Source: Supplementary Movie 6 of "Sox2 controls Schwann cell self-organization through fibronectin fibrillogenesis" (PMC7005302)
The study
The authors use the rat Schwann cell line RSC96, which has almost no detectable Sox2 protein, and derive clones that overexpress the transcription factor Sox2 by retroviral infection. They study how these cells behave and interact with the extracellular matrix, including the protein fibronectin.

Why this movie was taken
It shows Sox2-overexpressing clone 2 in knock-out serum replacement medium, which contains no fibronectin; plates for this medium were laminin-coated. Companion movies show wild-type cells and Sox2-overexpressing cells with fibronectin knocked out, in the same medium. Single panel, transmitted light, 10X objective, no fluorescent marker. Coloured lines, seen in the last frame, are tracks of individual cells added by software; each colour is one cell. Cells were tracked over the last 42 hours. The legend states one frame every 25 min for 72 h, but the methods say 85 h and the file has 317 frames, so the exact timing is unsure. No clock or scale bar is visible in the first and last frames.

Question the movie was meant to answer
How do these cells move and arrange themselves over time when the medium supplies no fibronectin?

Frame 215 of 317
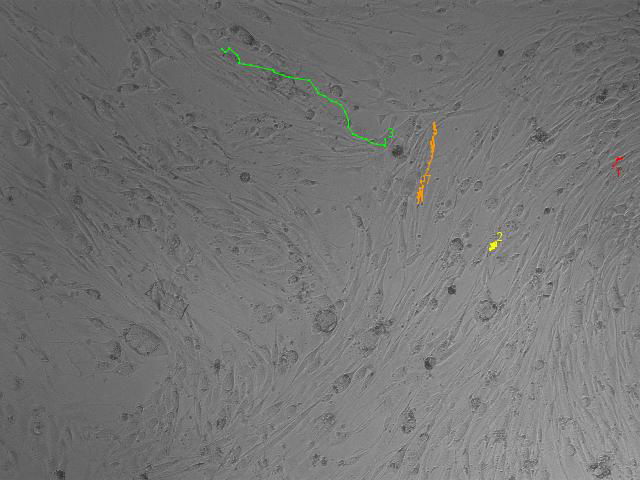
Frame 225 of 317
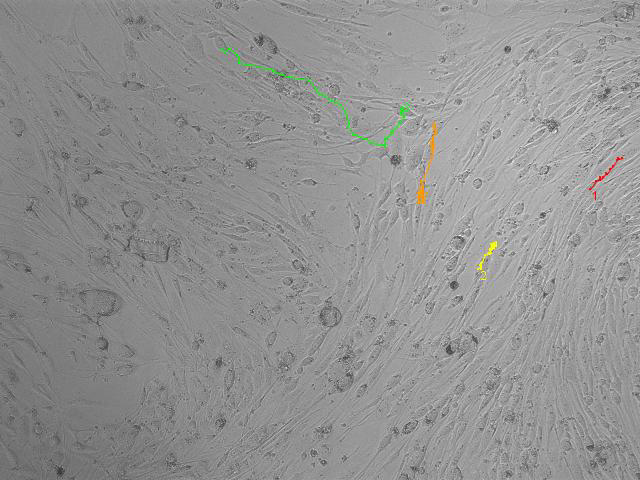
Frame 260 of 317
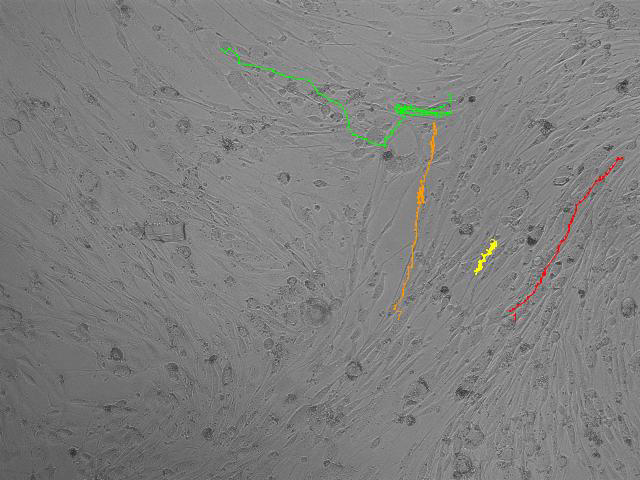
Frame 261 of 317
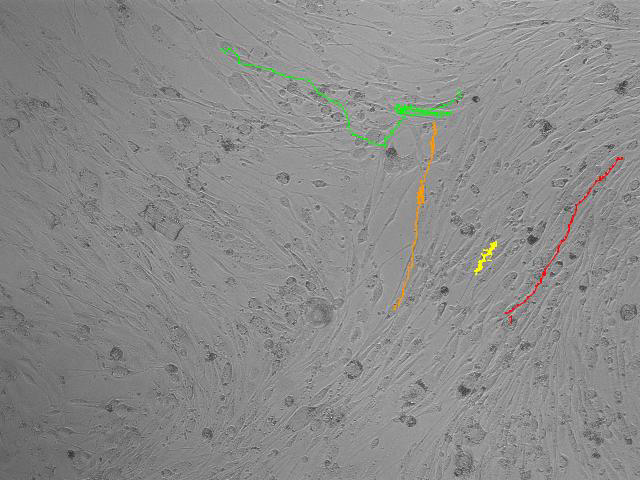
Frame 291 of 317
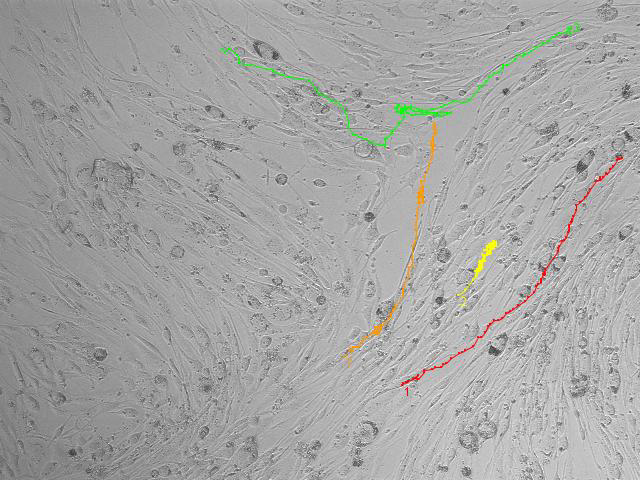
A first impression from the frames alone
Shuttling cells retrace nearly the same path, overshoot their old limit and then break out: possible self-made footprint memory. Seen: the junction cell goes back and forth over almost one line (about 235-260), goes slightly past its end at 260-262, then runs along the curved upper strands. The steep-stream cell thickens one short track segment for about 80 frames, passes its lower limit at 289-292, then makes a long run. Established: in other epithelial work, cells that deposit matrix footprints, including fibronectin, oscillate over the conditioned stretch and advance their turning points step by step. Inference: with no fibronectin supplied, Sox2-high cells may be conditioning and re-reading their own track. This would explain long shuttling followed by escape better than simple confinement by neighbours, which predicts random or fixed turning points. Two cells only.

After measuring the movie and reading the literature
Back-and-forth Schwann cells, but no footprint memory
Two of four tracked Schwann cells each moved out and back once before leaving, and one of six tracked cells unable to make fibronectin did much the same, so the movie gives no sign of a self-made fibronectin memory.

The tests the footprint idea needs come first. A growing series of turning points: not seen in 0 of 2 shuttling cells, because each makes only one round trip. Absence without fibronectin: came out against the idea in 1 of 6 knockout tracks. A many-cell turning-point plot, a contact score and live-labelled fibronectin could not be run.

These are spindle-shaped Schwann cells forced to express Sox2, packed in a layer with a strong grain. In 2 of 4 tracked cells the reversals are real, and stage drift does not explain them. The junction cell ran about 48 px right (229-239), returned by 247, waited, and left from 255. Its exit lies 5-8 px above the first run and bends onto another strand. The steep-stream cell drifted down about 30 px, hovered, was back near its start by about 256-276, and passed its old limit at 288. Its lower limit crept from 29 to 35 px in one dwell; its upper limit did not move. A cell that turns and later leaves must pass its old limit, so overshoot alone is no evidence of memory.

In the footprint study, MDCK cells make many turns and both walls move apart (PMC8257581). Here that is hardly testable. In the knockout movie one cell climbs 47 px, retraces, ends about 28 px past its start, dwells, goes sideways and back, and leaves along that side. Retrace followed by passing an old limit by 20 px or more occurs in 1 of 6 knockout, 5 of 11 wild-type and 2 of 4 main-movie tracks. Counts depend on threshold and include a known false hit, so they show occurrence, not rates. Some results do not favour my reading: the other aligned Sox2 layer shows 0 of 6, and the knockout culture is sparse, not a matched control. The knockout also leaves laminin and other matrix in place.

I favour ordinary reversal by bipolar Schwann cells, with the grain obliging them to return the way they came; the second half is inference. Isolated Schwann cells on laminin shift the soma more than 100 um, and some controls reverse (PMC3522601). Neighbour contact may add to it: a bright oval cell stood ahead at 1 turn, and Schwann cells show contact inhibition (PMC11052573), but contact is hidden by the overlay. Soma shuttling inside a long cell could explain the second track (PMC3972233).

The paper draws these tracks in Fig. 4f; Fig. 3 shows fibronectin, not tracks; I found no discussion of reversal. The cause of each turn remains untested.

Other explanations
1) Neighbour contact turning the cell (contact inhibition of locomotion), as contributor to at least one of the turns: about 40%; overlaps with the main explanation. For: at 1 turn (green, 236-239) a phase-bright oval cell sits 10-15 px ahead and stays while green is away; Schwann cells show N-cadherin-dependent contact inhibition (PMC11052573). Against: not scored for the other turns, no chance level measured in a layer where neighbours are everywhere, and green later passes that spot.
2) Fibronectin footprint memory: about 4%. For: 2 of 4 cells retrace and pass an old limit; yellow's lower limit crept 6 px; green's left limit moved ~6 px; Fig. 3 shows Sox2 cells make fibronectin fibrils in FN-free medium. Against: 0 of 2 cells shows a series of growing turns; yellow's upper limit fixed; green exits on another strand; 1 of 6 knockout cells retraces, overshoots and leaves; the layer was already crowded, so there is little unvisited ground.
3) Footprint of another matrix protein: about 4%. Not excluded by knockout; same missing series counts against it.
4) Nucleus or soma shuttling inside a long stationary cell (yellow only): about 25%. For: range of ~45 um is of the order of a cell length; known in bipolar glioma cells (PMC3972233). Against: cell ends not resolved.
5) Manual tracking switch: about 10% green, 15% yellow. For: hand tracking in MTrackJ of unmarked crowded cells. Against: positions continuous.

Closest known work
Nearest for the claim: PMC8257581 (opened). Isolated MDCK cells on fibronectin lines oscillate with growing amplitude and period, depositing fibronectin and laminin. Same: reversal along a line. Differs: many growing turns and conditioned-substrate tests; here one round trip per cell in a crowd. It also notes RPE1 cells oscillating without growth.
Nearest for my reading: PMC3522601 (opened). Single bipolar Schwann cells on laminin, large soma shifts and reversals in some controls. Differs: isolated primary cells, short times.
PMC11052573 (opened): contact inhibition between Schwann cells; contacts scored directly there, not here.
PMC3972233 (opened): nuclear oscillation in bipolar glioma cells on lines.
PMC7005302 (source, opened): draws the tracks, does not discuss reversal.
Left as new: only that reversals occur in 2 of 4 tracked Sox2-high cells within a layer described as directionally persistent; a small descriptive point.

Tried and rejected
Drift, stage jumps, repeated frames: rejected. First multi-movie extraction gave no output; rerun in a check, where main yellow was invalid (mixed with orange) and was redone in checks. The retrace detector finds both cells the reader saw, but also gave one false yellow event (260-295-312), so other hits may include errors; only the knockout cell was checked by eye. Counts change with threshold: for retrace then >=20 px beyond an old limit, main 3 of 4 / 2 of 4 / 1 of 4 and knockout 3 of 6 / 1 of 6 / 1 of 6 at 20 / 25 / 35 px; so no difference between conditions is claimed. Not run: turning-point test on many cells (untracked bodies could not be followed individually), contact score with a chance level (overlay hides the cells), sparse cells on lines and live fibronectin (need new experiments). Searches 24, 32, 36 for reversals in aligned spindle-cell layers found nothing closer among the abstracts shown.

